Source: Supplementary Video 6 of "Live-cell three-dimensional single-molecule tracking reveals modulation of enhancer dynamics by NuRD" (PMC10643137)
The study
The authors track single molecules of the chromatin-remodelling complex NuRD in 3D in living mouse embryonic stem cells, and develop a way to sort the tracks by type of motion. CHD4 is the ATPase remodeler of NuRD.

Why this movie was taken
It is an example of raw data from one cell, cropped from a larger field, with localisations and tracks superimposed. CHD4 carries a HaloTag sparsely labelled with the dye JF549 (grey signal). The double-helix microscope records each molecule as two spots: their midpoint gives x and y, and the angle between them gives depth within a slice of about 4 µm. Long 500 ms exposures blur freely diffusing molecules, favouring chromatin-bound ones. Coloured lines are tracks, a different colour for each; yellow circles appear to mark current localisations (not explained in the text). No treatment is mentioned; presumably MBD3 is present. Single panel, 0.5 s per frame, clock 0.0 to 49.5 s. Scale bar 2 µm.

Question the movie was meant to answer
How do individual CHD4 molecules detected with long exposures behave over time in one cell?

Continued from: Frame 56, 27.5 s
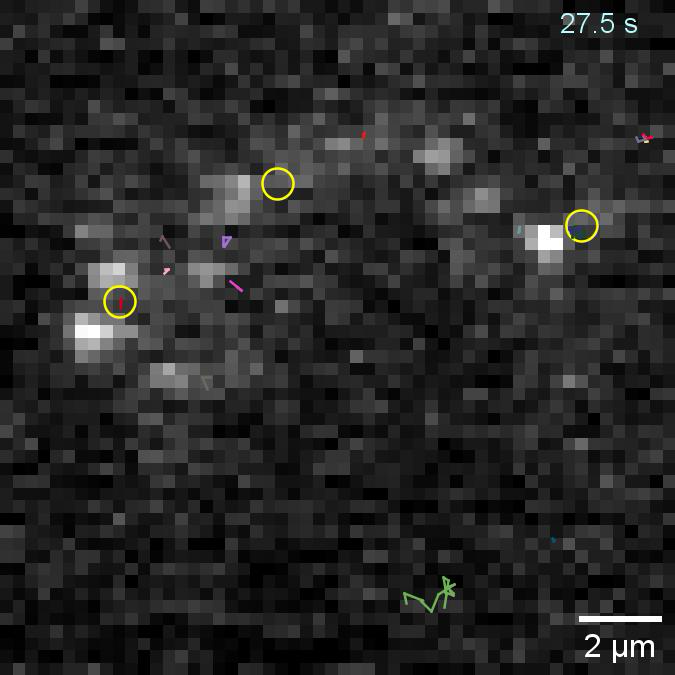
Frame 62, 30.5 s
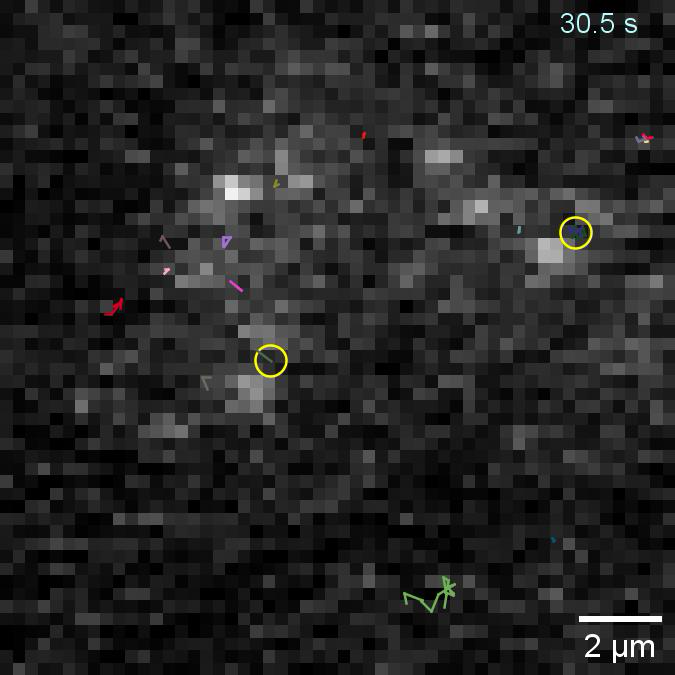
The CHD4 at the left of the field was held, probably by chromatin, for several seconds and is then lost. Its pair keeps nearly the same angle and gains five more localisations, making one step of about 0.4 µm while its depth changes little. It is still bright at 30.0 s and gone by 30.5 s. That abruptness fits single-dye bleaching, or release into diffusion too fast to record.

Lower in the crowded region, another CHD4 probably slows. Blurred light at 28.5 s gathers into a pair that turns toward upright, suggesting a change in depth, and gains two localisations about 0.5 µm apart. It has dimmed by 30.5 s, so this may be only a brief contact.

The uppermost CHD4 gains localisations at 28.0 and 28.5 s that agree with the one at 27.5 s. Its faint second spot stays at the same distance and angle while another cloud of CHD4 light drifts past it, so the held molecule is the better reading. The stable molecule inward from the right edge remains localised after about 19.5 s, though dimmer, and the dim unmarked pair beyond it has not moved.

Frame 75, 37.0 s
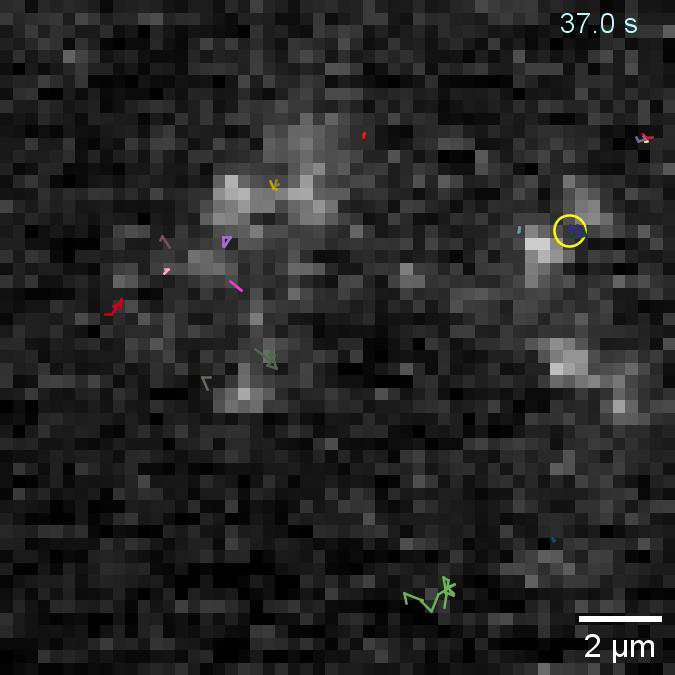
The CHD4 low in the crowded region was not making only a brief contact, as I suggested: it is held, probably by chromatin, for about 5 s. Its dim pair brightens into two upright spots about 1.6 µm apart by 34.0 s, and repeated localisations stay within about 0.7 µm, so its depth and position change little. By 35.0 s only faint light remains under the trailing marker, and a broad cloud fills the site at 36.0 s. Release into slower diffusion could explain the cloud, but so could bleaching followed by another labelled CHD4 passing through.

A much longer hold ends here without ever having been marked. The dim pair inward from the stable molecule, fixed within about 0.1 µm since 0.0 s, loses both its spots together between 33.0 and 33.5 s. Such a joint step points to one labelled CHD4, probably on chromatin for at least 33 s, and rules out fixed background.

The molecule inward from the right edge remains held about 26 s after its first localisation. Near the first track, the uppermost molecule is localised again from 31.0 to 32.0 s, close to where it was before. Below the stable molecule, a new unmarked pair appears at 37.0 s; CHD4 may be slowing or entering the slice.

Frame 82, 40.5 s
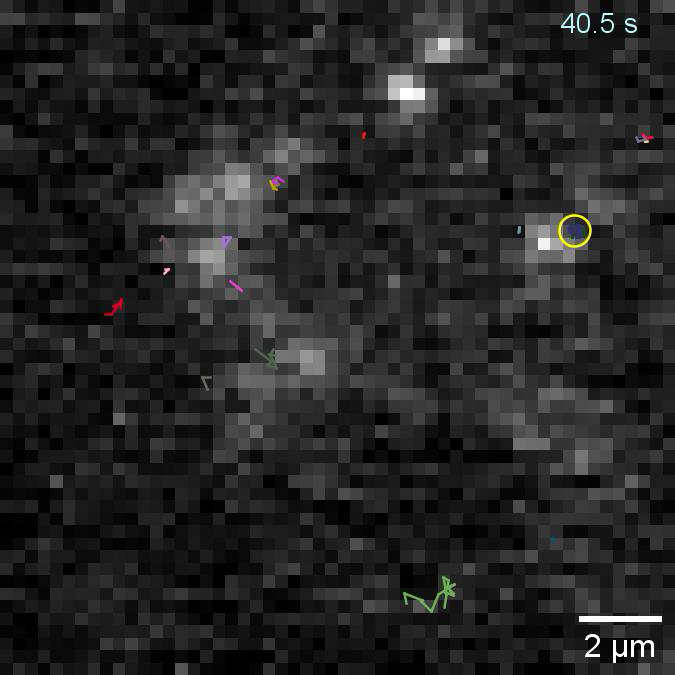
A CHD4 molecule probably enters the slice, or slows from fast diffusion onto chromatin, in the upper part of the field. Nothing stands out there at 40.0 s, but by 40.5 s it is a very bright, compact pair about 1.4 µm apart. One quiet exposure shows little movement within 500 ms, not lasting attachment.

By contrast, the CHD4 below the stable molecule did not settle: its pair dims at 37.5 s and is lost in diffuse light by 38.0 s, without a localisation. The molecule inward from the right edge is still localised, about 29.5 s after first being marked. Its brightness rises, then falls by 40.5 s, so dimming alone does not signal release. Both its spots have begun to shift together, by roughly 0.1 to 0.2 µm from 36 s on, as a slowly drifting piece of chromatin would carry it.

Near the first track, the uppermost CHD4 gains four localisations in a row, from 38.0 to 39.5 s, within about 0.35 µm of one another and of earlier ones. A held CHD4 is the best reading, with other CHD4 light broadening around it by 40.5 s.

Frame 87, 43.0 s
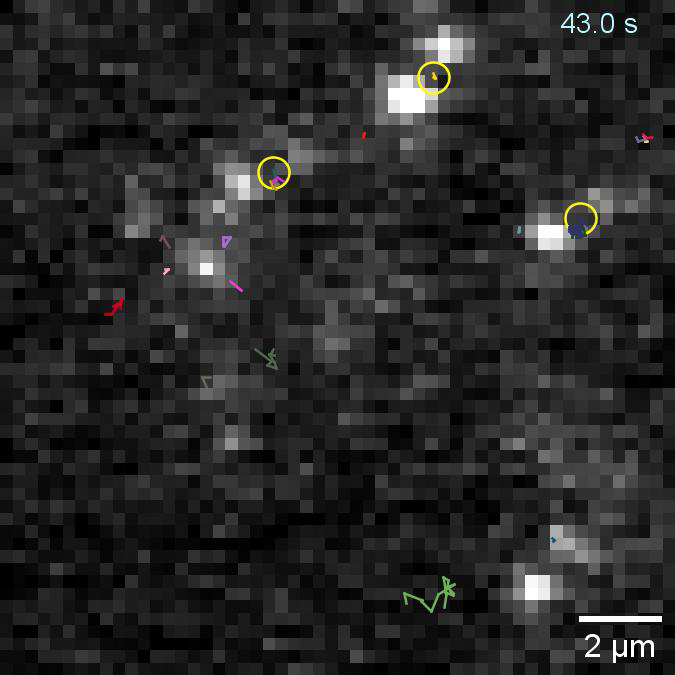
The CHD4 in the upper part of the field was captured, probably by chromatin, and did not just pass through. Its bright pair persists in all exposures from 40.5 to 43.0 s and gains five localisations within about 0.1 µm. It keeps nearly the same angle, so depth changes little too. This is among the most confined molecules so far.

Near the first track, the uppermost CHD4 is localised in four exposures in a row, within about 0.2 µm, with its faint partner at normal spacing. Its bright spot has been in place since 0.0 s, so one CHD4 has probably been held there for about 43 s, the longest hold so far. Below it, broad light spreads and fades, consistent with CHD4 diffusing away.

The stable molecule inward from the right edge is still localised after about 32 s, but its midpoint has shifted about 0.3 µm from its early cluster. Its two spots move together and keep their spacing, so this is probably real motion of the chromatin that holds it.

At lower right, a bright pair appears between 42.5 and 43.0 s, about 0.7 µm from an earlier brief track. CHD4 may be slowing or entering the slice; attachment is untested.

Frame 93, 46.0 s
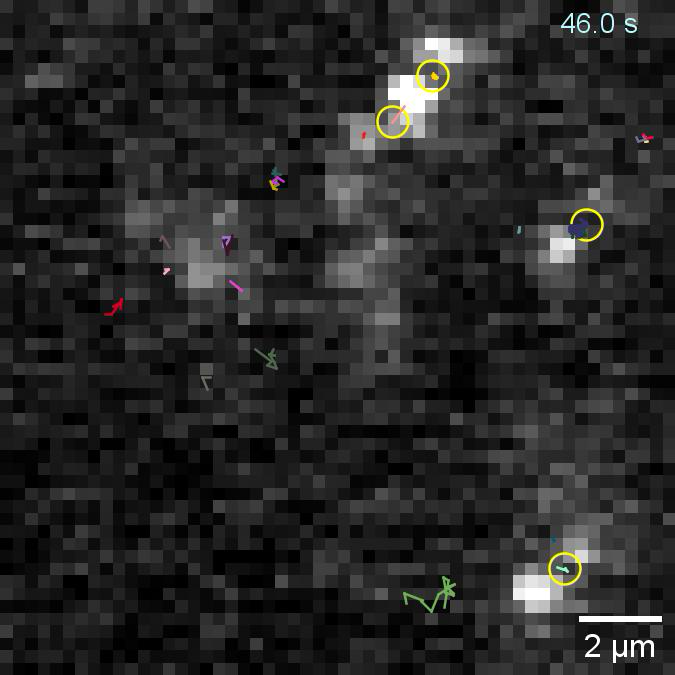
Two CHD4 molecules keep firm holds, probably on chromatin, while the longest-held one is lost. The lower-right CHD4 was captured: it gains six localisations within about 0.2 µm, dimming at 44.0 s without moving away. The upper molecule also stays nearly fixed. From 44.5 s its lower spot stretches away from it, and by 45.0 s a second localisation appears about 1 µm away, shifting by about 0.35 then 0.15 µm. Another CHD4 may be slowing beside it, although the new track could borrow the held molecule's bright spot.

Near the first track, the uppermost CHD4 had been in view since 0.0 s. Both its spots are intact at 44.0 s and vanish together by 44.5 s, leaving a trailing marker. One dye bleaching, or one CHD4 released into fast diffusion, would give such a step, so its stay on chromatin was at least 44 s. A neighbouring three-point track ends with it because that track was a false match using its bright spot. Compact light remains below, still within about 0.3 µm of where it was at 22.5 s, so another CHD4 may be held there among mobile ones.

The stable molecule inward from the right edge persists after about 35 s, its shift from the early cluster still about 0.3 µm.

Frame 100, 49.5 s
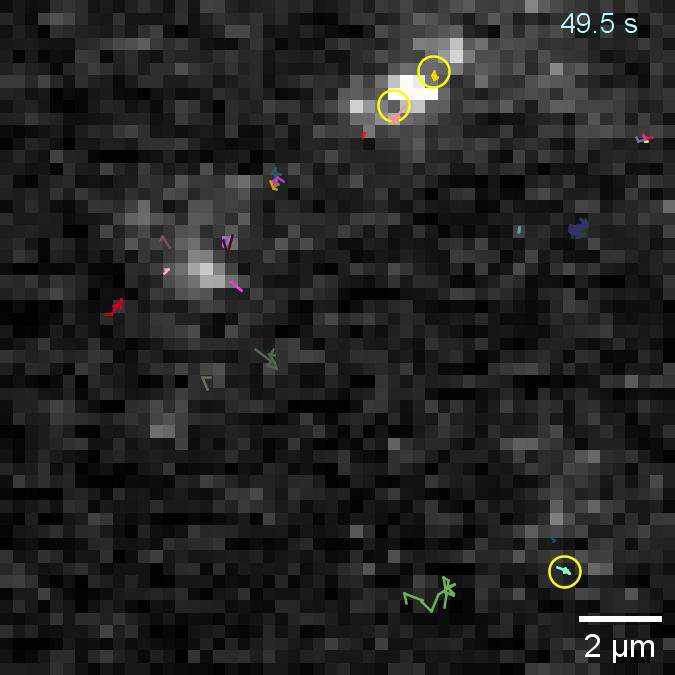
Another long-held CHD4 is finally lost. The molecule inward from the right edge is still bright at 47.0 s, near its recently shifted position, is dimmer in the 47.5 s exposure and gone by 48.0 s, about 37 s after it appeared. Both spots go together. Unbinding, bleaching or depth escape could each explain this, so its true stay on chromatin may be longer. The lower-right CHD4, held within about 0.2 µm for some 6 s, fluctuates in brightness and disappears at 49.5 s, leaving only its trailing marker.

The upper CHD4 remains held after about 9 s, with the movie ending before its loss. Light beside it broadens strongly from 47.0 to 48.0 s, probably as another CHD4 moves past, then contracts to a spot at normal pair spacing from its bright lower spot. The neighbouring track resumes about 0.35 µm away, so it may still borrow that spot.

Below the site of the lost uppermost molecule, hazy light comes and goes around a spot that hardly moves, consistent with mobile CHD4 passing a held one that is never cleanly localised. In this cell, observed holds thus span about 1 s to at least 44 s.

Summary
CHD4, NuRD's ATPase, remodels nucleosomes at enhancers and promoters and reaches them by alternating between diffusion and chromatin binding. The 500 ms exposures favour slow molecules, so most tracks here probably report CHD4 riding on chromatin. The movie shows no remodelling or transcription.

Three CHD4 molecules are already in place at 0.0 s. The right-edge one lasts to 20.5 s, a dim pair further inward to 33.0 s though never marked, and the uppermost one near the first track to 44.0 s. A fourth, inward from the right edge, is held from 10.5 to 47.5 s, almost fixed until a late shift of about 0.3 µm. In all four, both spots vanish together within one or two exposures, as one dye molecule would. A lower-edge molecule is held from about 2.5 to 10.5 s, wandering about 1 µm before it is lost. The left molecule (25–30 s), the one low in the crowded region (to about 35 s) and the lower-right one (from 43 s) last about 5 to 6 s; the upper one, from 40.5 s, outlasts the movie. Other CHD4 gathers only briefly. Around the first track, light blurs and regathers throughout, consistent with mobile CHD4 passing held molecules. Each loss could be release, bleaching or depth escape.

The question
The movie answers partly. Detected CHD4 molecules behave unequally within one cell: some stay in view for about 1–2 s, others for 5–8 s, and four for about 20 to 44 s. Most long-held molecules jiggle within 0.2–0.4 µm, as expected on chromatin, whereas the lower-edge one travels. The 16.0 and 30.5 s frames show the most stable holds, 9.0 s the start of the excursion, and 49.5 s the accumulated tracks, mostly compact. Tracks understate the holds badly: the right-edge molecule is marked in fragments, the dim pair never, and some tracks are false matches between spots of two molecules. True residence times remain unknown because bleaching also ends the light. For comparison, yeast remodellers of other families stay bound for 4–7 s after correction for bleaching (PMC8352589). Free diffusion is largely blurred out, and one cell without an MBD3-deficient comparison cannot show what the complex contributes.

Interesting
Some CHD4 is held much longer than any track shows. In the longer recording this movie was cropped from (Supplementary Video 2), light at the three starting sites was already present roughly 20 to 60 s earlier, so those stays may exceed a minute. I am confident of the persistence and, from the joint step losses, that each is a single emitter at its end; replacement between the images I compared, or dye not attached to active CHD4, is possible. Time-lapse imaging with dark intervals and a bleaching-matched histone control would test it.

The lower-edge CHD4 travels about 1 µm while others stay put. It could be riding mobile chromatin, or releasing and rebinding nearby. I am confident of the motion but not its cause. Co-imaging a tagged locus or histone, and comparing ATPase-dead CHD4, would help.

At lower right, CHD4 is caught near 13 s and again near 43 s, about 0.7 µm apart. This could be a preferred binding region, but the two pairs lie at different angles, hence different depths, and chance is quite plausible. Longer recordings with enhancer labels and randomised-position statistics would decide.

